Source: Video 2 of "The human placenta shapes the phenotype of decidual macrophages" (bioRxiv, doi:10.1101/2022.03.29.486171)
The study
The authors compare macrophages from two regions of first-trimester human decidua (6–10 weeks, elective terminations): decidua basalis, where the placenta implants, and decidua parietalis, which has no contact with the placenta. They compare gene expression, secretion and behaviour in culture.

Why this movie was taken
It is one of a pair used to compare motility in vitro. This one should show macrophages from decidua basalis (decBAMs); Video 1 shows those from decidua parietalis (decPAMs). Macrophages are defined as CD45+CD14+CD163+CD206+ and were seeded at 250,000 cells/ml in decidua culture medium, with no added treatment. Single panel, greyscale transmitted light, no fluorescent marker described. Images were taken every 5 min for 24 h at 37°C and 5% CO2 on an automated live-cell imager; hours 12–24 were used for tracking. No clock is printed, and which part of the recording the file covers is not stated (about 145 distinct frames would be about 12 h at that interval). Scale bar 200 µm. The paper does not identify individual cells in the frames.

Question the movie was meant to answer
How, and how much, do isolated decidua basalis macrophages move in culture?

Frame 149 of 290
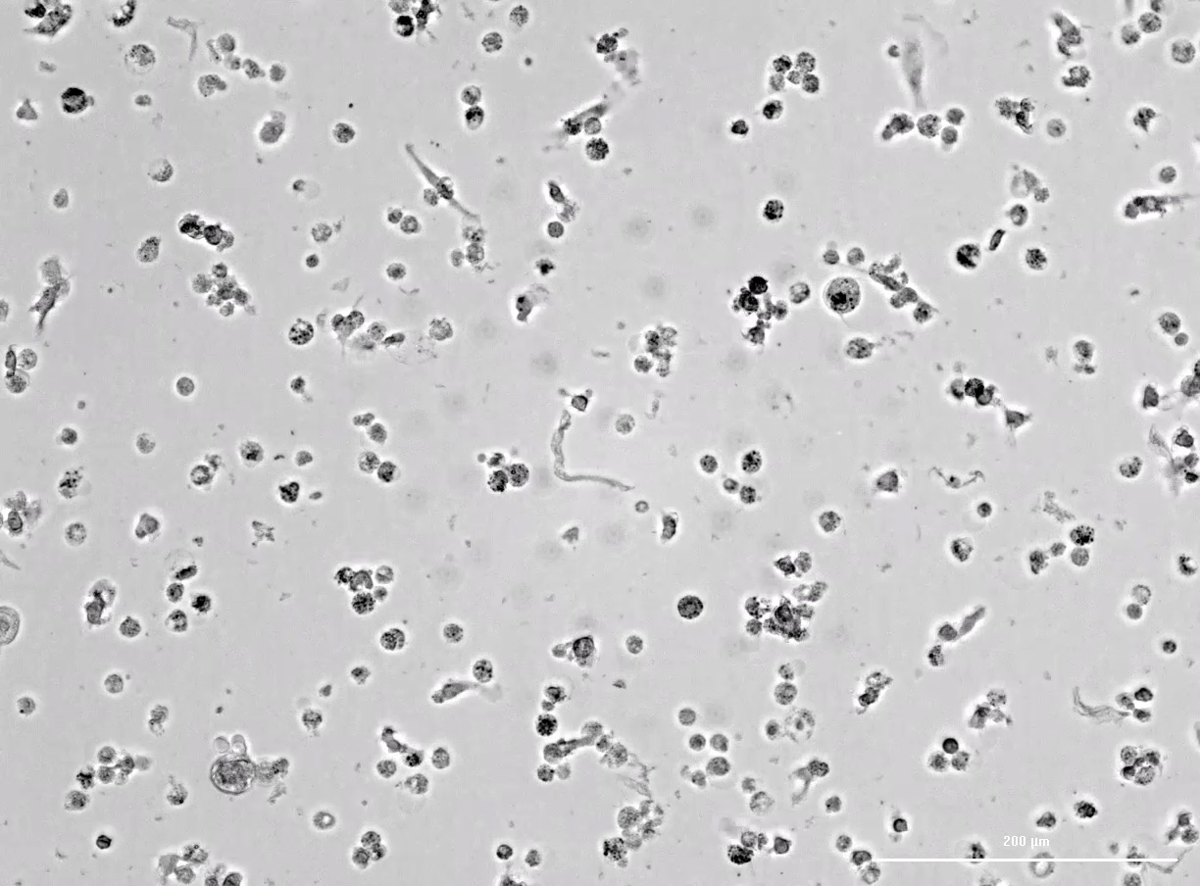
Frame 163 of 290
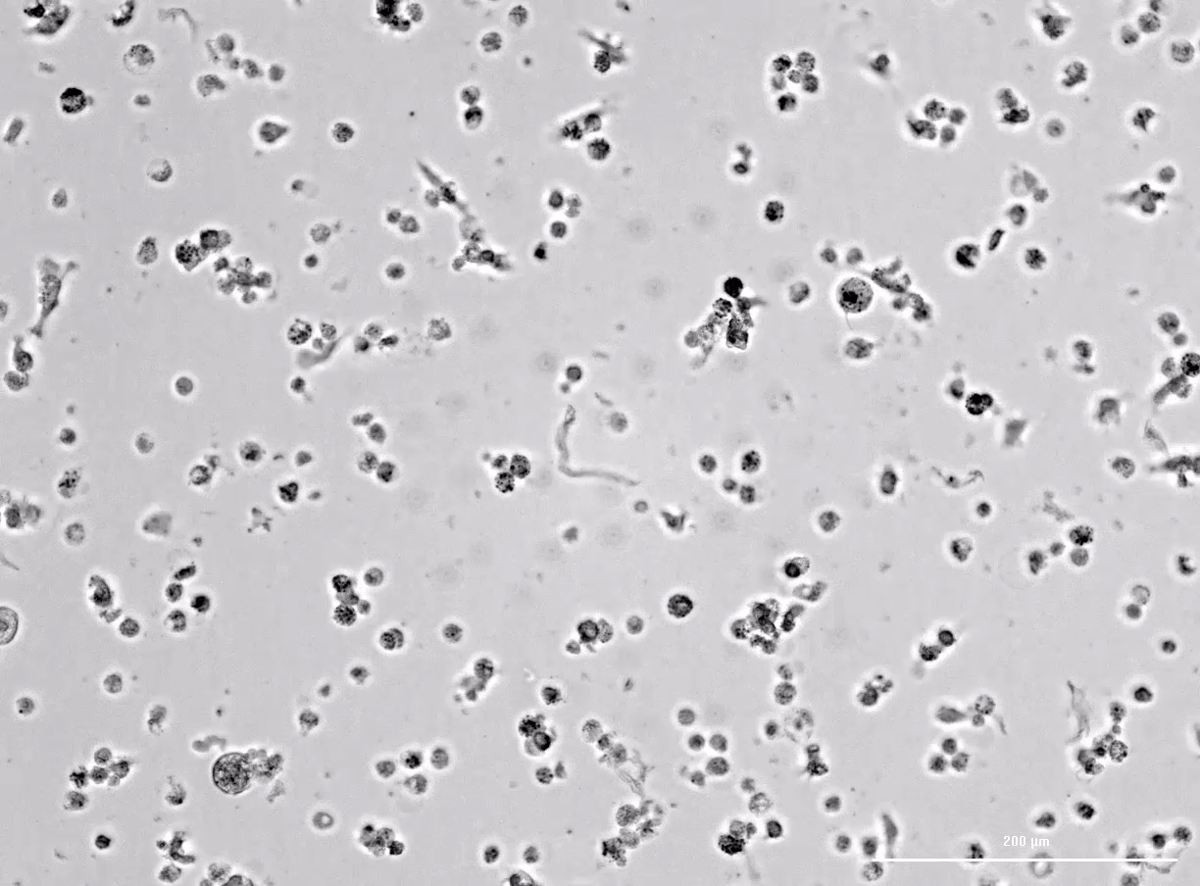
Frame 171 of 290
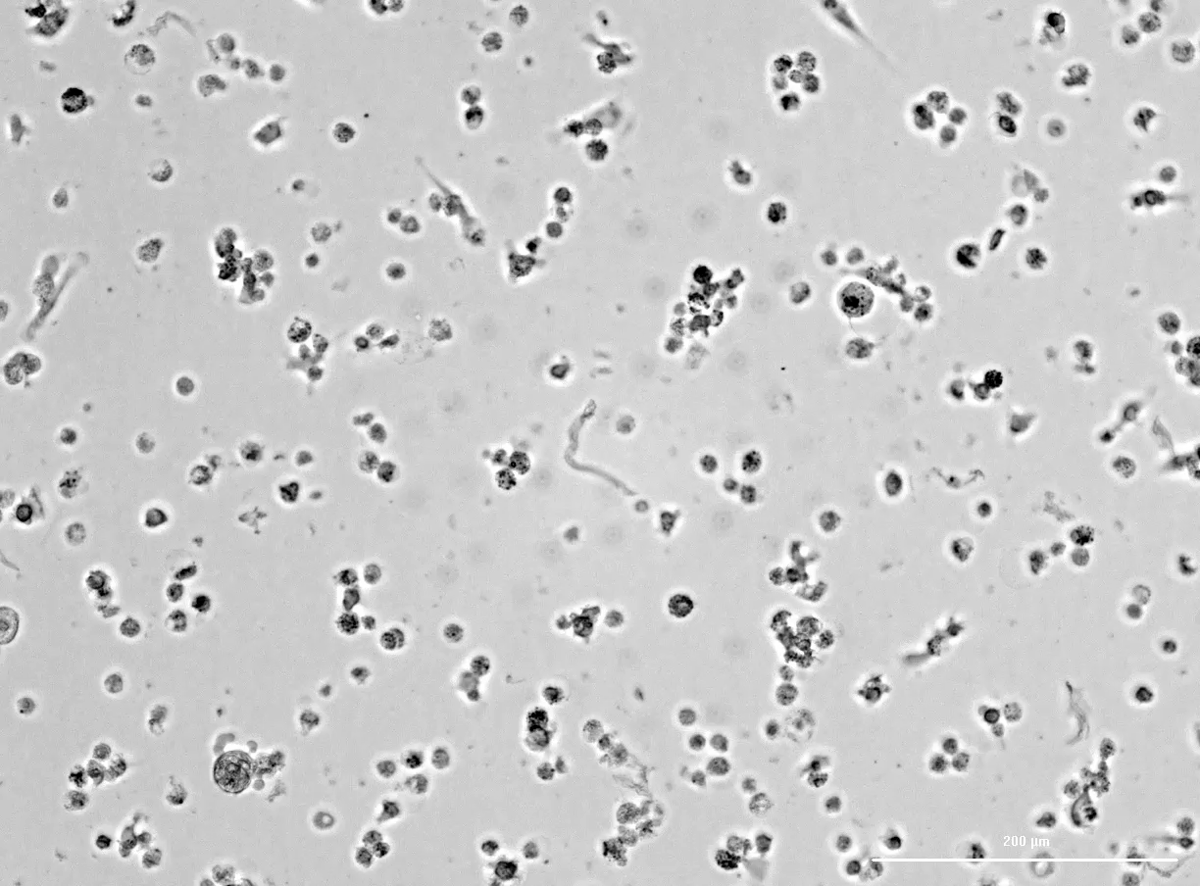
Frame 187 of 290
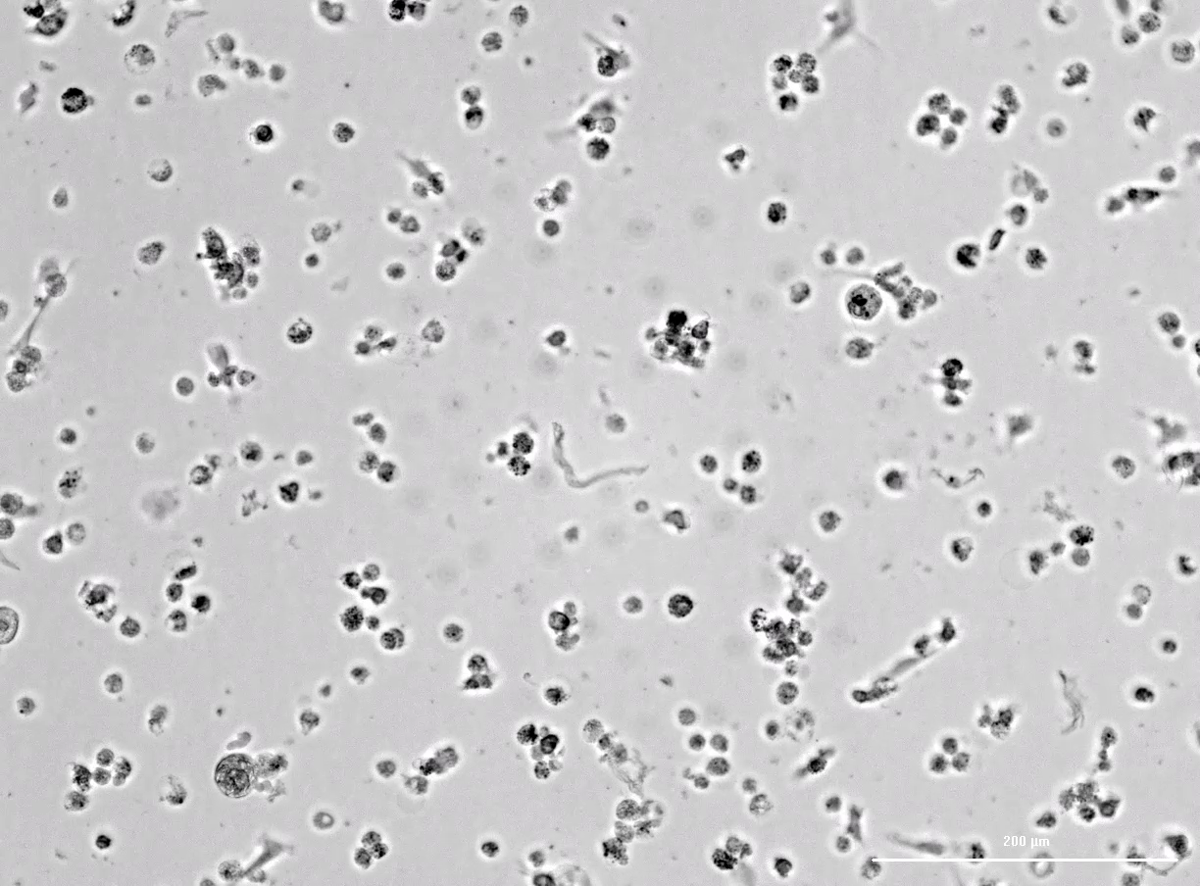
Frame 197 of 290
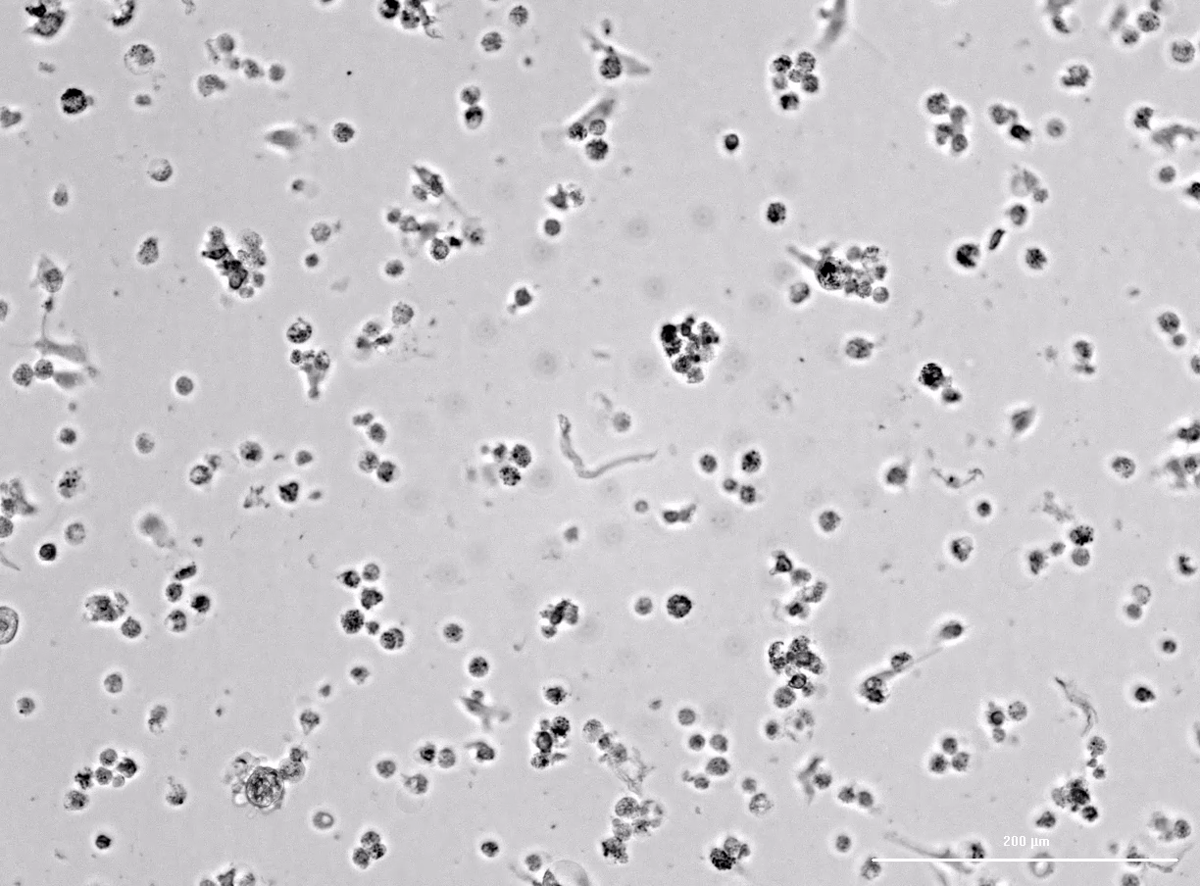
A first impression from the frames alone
Flat carrier cells under rounded groups account for much of the group movement. Seen: spread cells emerge from beneath rounded companions at several sites (fan-shaped cell by frame 149, process projecting from the chain at 197, spread cell left of the bent strand at 269, pale cell at 281). Groups travel or split when such processes extend or shorten. Inference: many rounded cells are passengers, so tracking cell bodies would mix active crawling with towing and count one motor cell several times. The carriers could be macrophages tethering dying cells or stromal contaminants.

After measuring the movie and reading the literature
Flat crawling cells sometimes carry round neighbours
In one dish of cells isolated from the human womb lining, thin flat cells slip out from under clusters of round cells, and at two of five clusters checked a round cell clearly travelled along with one, but most of the movement in the dish is not shown to come from this.

What cannot be settled comes first. The movie has no marker for macrophages, stroma or dying cells, and which cell pulls which was not tested by lead-lag timing. Carriage is seen; force, adhesion and identity are inferred.

Most bodies in this decidua basalis culture hardly move: 73% of 4,503 half-hour windows are static, with under a pixel of drift. Pale thin cells appear from beneath, or lie against, rounded groups. Of five sites, two show clear carriage. In the upper chain a flat cell emerges at 139-143, overlaps a nearly static round body at 151 and leaves with it, about 36 um by eye; the group left behind does not follow. Left of the bent strand a granular cell stays at the rear end of an elongating cell and travels 50 um, its companions 16-17 um and a separate neighbour none, though the group was already moving before the flat cell was plain. Two sites are suggestive: a six-cell group, still since 171, rearranges once a flat cell arrives, and a large granular cell is drawn into the chain at 191-195, but that cell had moved earlier with no visible carrier. One site speaks against: the lower clump goes on moving after its pale cell leaves and rounds up.

Across the field, touching movers share direction (cosine 0.48, 79 pairs, against 0.09 slightly further off), yet 36% of a mover's neighbours stay static. Only 80 of 635 moving windows have a co-moving neighbour, perhaps an underestimate, and 257 are isolated cells. Grouped bodies move scarcely more often than isolated ones. In a shuffled montage a flat cell was visible in about 11 of 20 movers and absent in about 9. Ruffling dark cells also move within groups.

So the observation stands and the inference is only partly supported: carriers move some bodies, but are not shown to account for much of the group movement. Shape switching and the viable CD14+ sort favour macrophages over stromal cells without proving it.

Video 1 shows similar flat cells by eye, with weak co-movement (0.16). One field each allows no regional conclusion.

The paper plots tracks and speeds only (Figs 5D,E and 6C); no rule for grouped or immobile cells was found, so any bias is unknown. CD14 tethering of dying cells is known; what is added is a modest time-lapse case.

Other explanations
(a) Rounded or ruffling cells crawl actively as loose groups. For: dark ruffling cells; large granular cell moving at about 145-155; shared direction alone does not separate this from towing. Against: some granular cells stay within a pixel for hours until a flat cell arrives. About 35% as the main cause of group motion, and probably a contributor.
(b) Flat cells are contaminating stromal cells or trophoblast. For: long spindle shapes, no marker. Against: round-flat switching in a few cells, viable CD45+ CD14+ sort in Methods. About 20%.
(c) Carrier and rider are one macrophage, the round part being its body or cargo. Possible for the small body over the flat cell after 151, though it was separate before. About 10%.
(d) Drift, flow, focus, duplicated frames: drift <1 px, neighbours static, duplicates removed. Under 3%.
(e) Segmentation splitting one cell in two, inflating the pair cosine: pairs <16 px excluded, Video 1 stays low; large split cells may still contribute.

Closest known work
Nearest opened: PMC3728300 (passages): CD14 tethers apoptotic cells to phagocytes. Same: a probable adhesion step between CD14+ cells and dying cells. Differs: interaction assays, no transport by a crawling cell in the passages read; rider death is unproven here. Left as new: a time-lapse case of flat cells carrying round bodies at 2 of 5 sites in decidual cultures.
Also opened in passages: PMC7617514, spontaneous aggregates of human monocyte-derived macrophages, no carrier mechanics read; PMC6958389, bovine macrophage clusters with time-lapse motility, no carriers read; PMC11687909, macrophage shape linked to motility by tracking, no passengers read.
Abstracts only, not opened: PMC4669813 (Mer tethering), PMC4510452 (round and spindle macrophages), PMC7612538 (live efferocytosis in fly). Nine searches found no report of macrophages towing round neighbours; several returned off-topic hits, so absence is weak evidence.

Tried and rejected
Speed by neighbour count: no clear rise in groups in this movie; in Video 1 it rises (33% of windows >5 um with two or more neighbours, against 15% isolated). First pair test had no lower distance (0.41 main, 0.04 Video 1); repeated with a 16 px floor. Template track of the large granular cell discarded (correlation 0.30). First crop of the upper chain missed the fan-shaped cell, corrected in a check. Claim that towing explains much of all motion: rejected (80 of 635; 257 of 635 isolated). Bias of the published speeds: not testable, tracked cells are not identified. Lead-lag of flat cell and rider: not run.

